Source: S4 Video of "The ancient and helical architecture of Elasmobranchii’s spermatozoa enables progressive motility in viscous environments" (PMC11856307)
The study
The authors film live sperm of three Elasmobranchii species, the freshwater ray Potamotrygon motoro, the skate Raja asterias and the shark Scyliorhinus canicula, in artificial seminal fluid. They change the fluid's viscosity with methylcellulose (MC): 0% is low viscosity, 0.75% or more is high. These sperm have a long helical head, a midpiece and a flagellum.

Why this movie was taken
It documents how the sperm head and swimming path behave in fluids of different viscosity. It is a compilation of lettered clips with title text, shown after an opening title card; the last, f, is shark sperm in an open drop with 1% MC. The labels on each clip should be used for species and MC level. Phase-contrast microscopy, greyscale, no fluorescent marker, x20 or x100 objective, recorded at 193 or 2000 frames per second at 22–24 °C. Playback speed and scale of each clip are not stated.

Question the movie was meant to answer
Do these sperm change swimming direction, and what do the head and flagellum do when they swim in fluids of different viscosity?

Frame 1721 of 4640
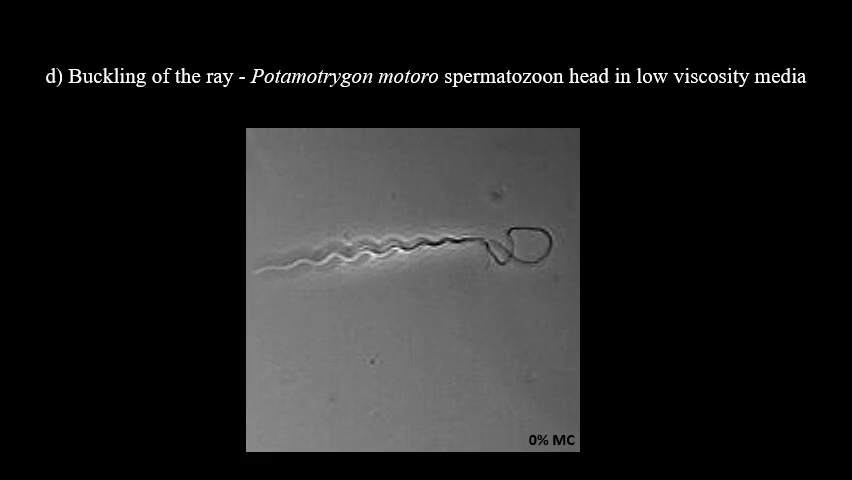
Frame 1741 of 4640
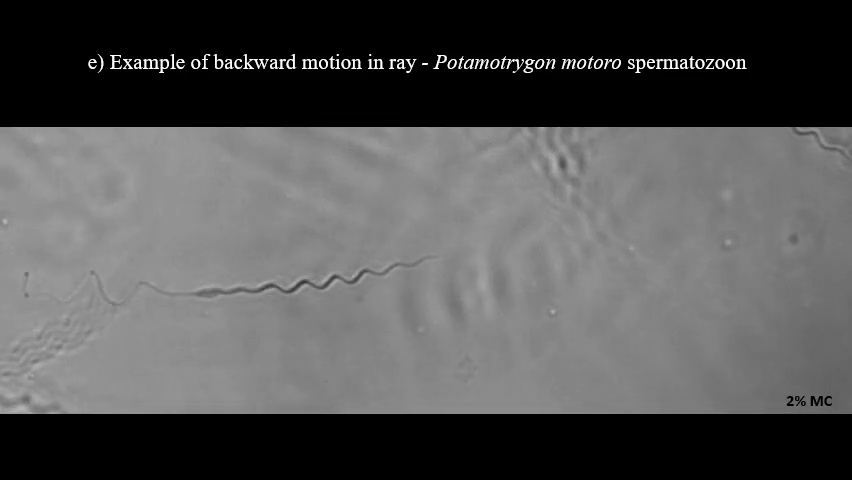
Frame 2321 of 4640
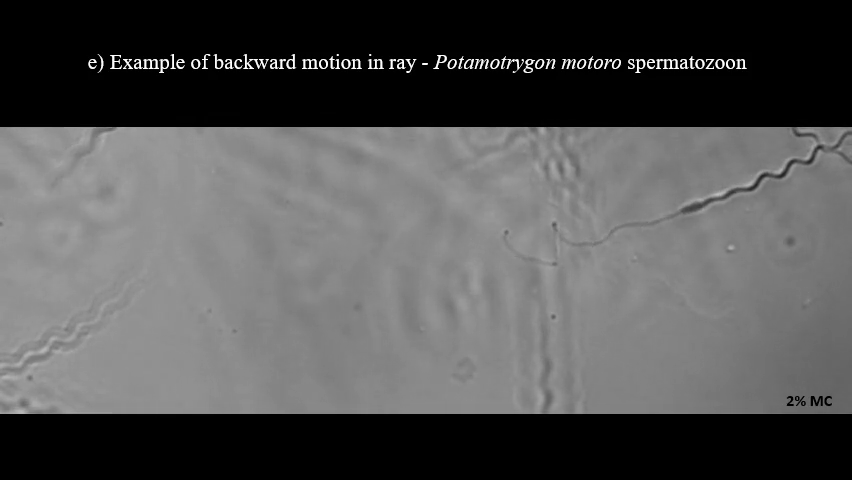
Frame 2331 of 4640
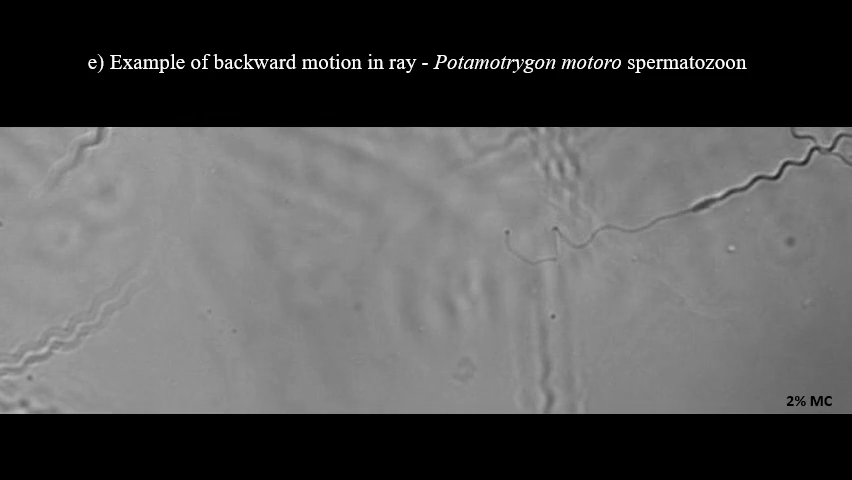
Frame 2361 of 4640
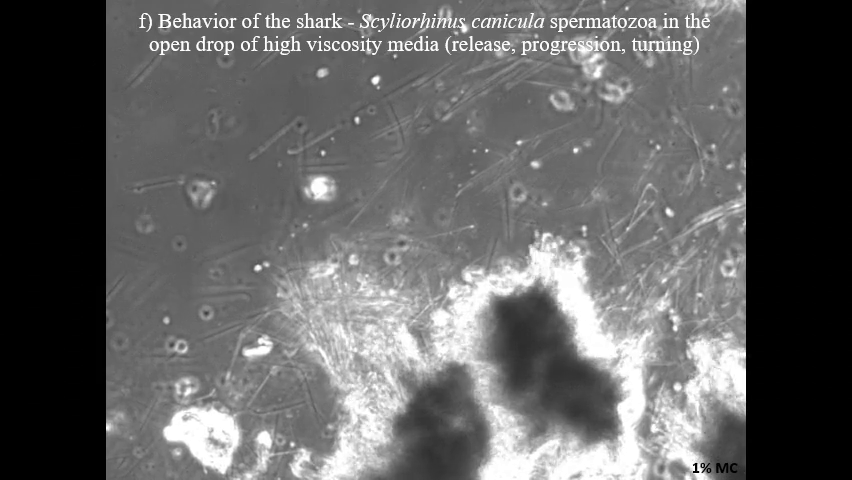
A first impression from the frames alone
Ray sperm backs up twice while its flagellar bends stay fixed in the fluid and are packed into folds. Frames show: the head is farther forward at 1849, back by 1981, forward and back again around 2113, then far forward by 2321-2331. Specks stay put and the head stays nearly straight. During retreat the outer flagellar bends hold almost the same place in the fluid while the head base moves into them, and the fold later unrolls. The caption announces backward motion but not that it repeats, that the cell recovers, or this geometry. Inference: the flagellum anchors in the polymer fluid and hauls the head back, by shortening its end-to-end length or by a tip-to-base wave. Head buckling does not explain it. Sustained reversal of flagellar waves is uncommon in animal sperm.

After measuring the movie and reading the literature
Ray sperm backs up twice, crumpling its tail
In thick fluid, one stingray sperm twice backs up by about five turns of its corkscrew head, its head spin apparently reversing, while its tail crumples into folds that later unroll as the cell swims on.

Missing first: the decisive test, a curvature kymograph at full frame rate, cannot be run, because only every eighth frame is available. Nor can calcium or Newtonian-fluid controls. Everything below is one cell and two events.

A ray sperm in 2% methylcellulose swims forward, backs up, recovers, stands still, backs up again and swims away. Both retreats are real: -154 and -141 px, about five pitches of its head helix. Specks move about 6 px in the whole clip and a neighbour crosses independently. The standstill before the second retreat is genuine, since the neighbour keeps moving; before the first there is only a slowing.

The first reader suspected that the tail anchors and hauls the head. The helical head gives a test, because its crests report spin. Choosing always the smallest possible turn, the spin sign follows swimming direction in 4 of 4 very slow steps and 11 of 12 steps below 6 px. Below 10 px it is only 13 of 20; aliasing would produce that decline, but it means that the fast part of each retreat is untested. In 9 of the 12 slower steps the head turns faster than a no-slip screw, which a helix merely dragged through fluid should not do (inference). One step of the 12 goes the wrong way, and one later step turns more slowly than a screw.

The flagellum behaves as described, with corrections. At the onset of each retreat bends shift toward the base: three bends by 24-36 px in the first, one by 12 px in the second. They then stay at fixed positions along the tail while folds sharpen. They are not strictly fixed in the fluid. In the first retreat the base moves back 63 px and the visible end forward 24 px, so the tail may be shortening actively, or its end may still push forward. Yet in 2 of 2 retreats the head base ends up beyond the earlier folds, so hauling toward a fixed anchor cannot be the whole story. Fixed bends may also be stroboscopic; the authors note that waves look frozen when wave and rotation frequencies match.

The source paper already cites this clip for backward motion and describes stopping, tip-to-head waves, opposite spin and unscrewing in skate bundles. It calls backward motion previously known. Its viewed figures do not plot it. Left over are single-cell numbers, the repeat with recovery, and the folding. No searched paper matched, but the cited older elasmobranch papers could not be read.

Verdict: observation confirmed; reversed drive with unscrewing is the best account (0.7), hauling a possible contributor. The main biology is in the source, so interest is modest.

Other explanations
1. Flagellum anchors and hauls the head by shortening. For: ends converge in retreat 1 (63 px back, 24 px forward) at roughly constant traced length, 221-240 px, and bends fixed in arc length in both retreats. Against: head spin reverses; the base passes the earlier folds in 2 of 2, which hauling to a fixed anchor cannot do. Sole cause 0.12; contributor 0.4.
2. Mixed drive: head and proximal tail reversed, distal tail still pushing forward. For: end convergence. Untested: distal wave direction. 0.25 as a form of the leading account.
3. Passive polymer recoil. Against: retreat 2 starts after six to seven motionless kept frames and speeds up from -2 to about -14 px per interval; recoil should start fast and decay. 0.03.
4. Pull by a strand or collision. No strand or in-focus obstacle seen, and the cell later passes the same place. 0.05 as cause; 0.2 for an unseen obstacle as trigger.
5. Drift, flow or edit: excluded.

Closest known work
Nearest, opened: PMC11856307 (source). Same: backward motion of this very cell; wave and spin reversal with unscrewing in skate bundles. Left as new: single-cell numbers for ray, two retreats with recovery, and folds fixed along the tail.
PMC3098850 (opened): Drosophila sperm swim tail first in the female tract; no helical-head unscrewing or folding in the passages read.
PMC4448824, PMC6214516, PMC8571375 (abstract openings only): elastohydrodynamic sperm model and artificial swimmers, one bidirectional; not ray sperm.
Not read: source refs 47 and 68, and Wang et al. (ref 14; the id I tried was not in the collection). An earlier description of this folding there cannot be excluded.

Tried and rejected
Drift, splicing and frozen playback: rejected.
My earlier count of 11 of 11 slow steps: rejected, because alias choice was by continuity and borderline steps were included; replaced by the automatic test.
My earlier statement that full stops precede reversals generally: narrowed to 1 of 2 retreats.
'About ten reverse turns' and 'twice the no-slip rate': not kept as measurements.
Continuous retrograde wave throughout retreat: not demonstrated.
Crest fits at 2217-2249 left out (an out-of-focus cell overlaps the head). Forward bends (1785-1817, 1985-2025) were inspected but not traced as a control. Tracking single skate cells in S1e failed.

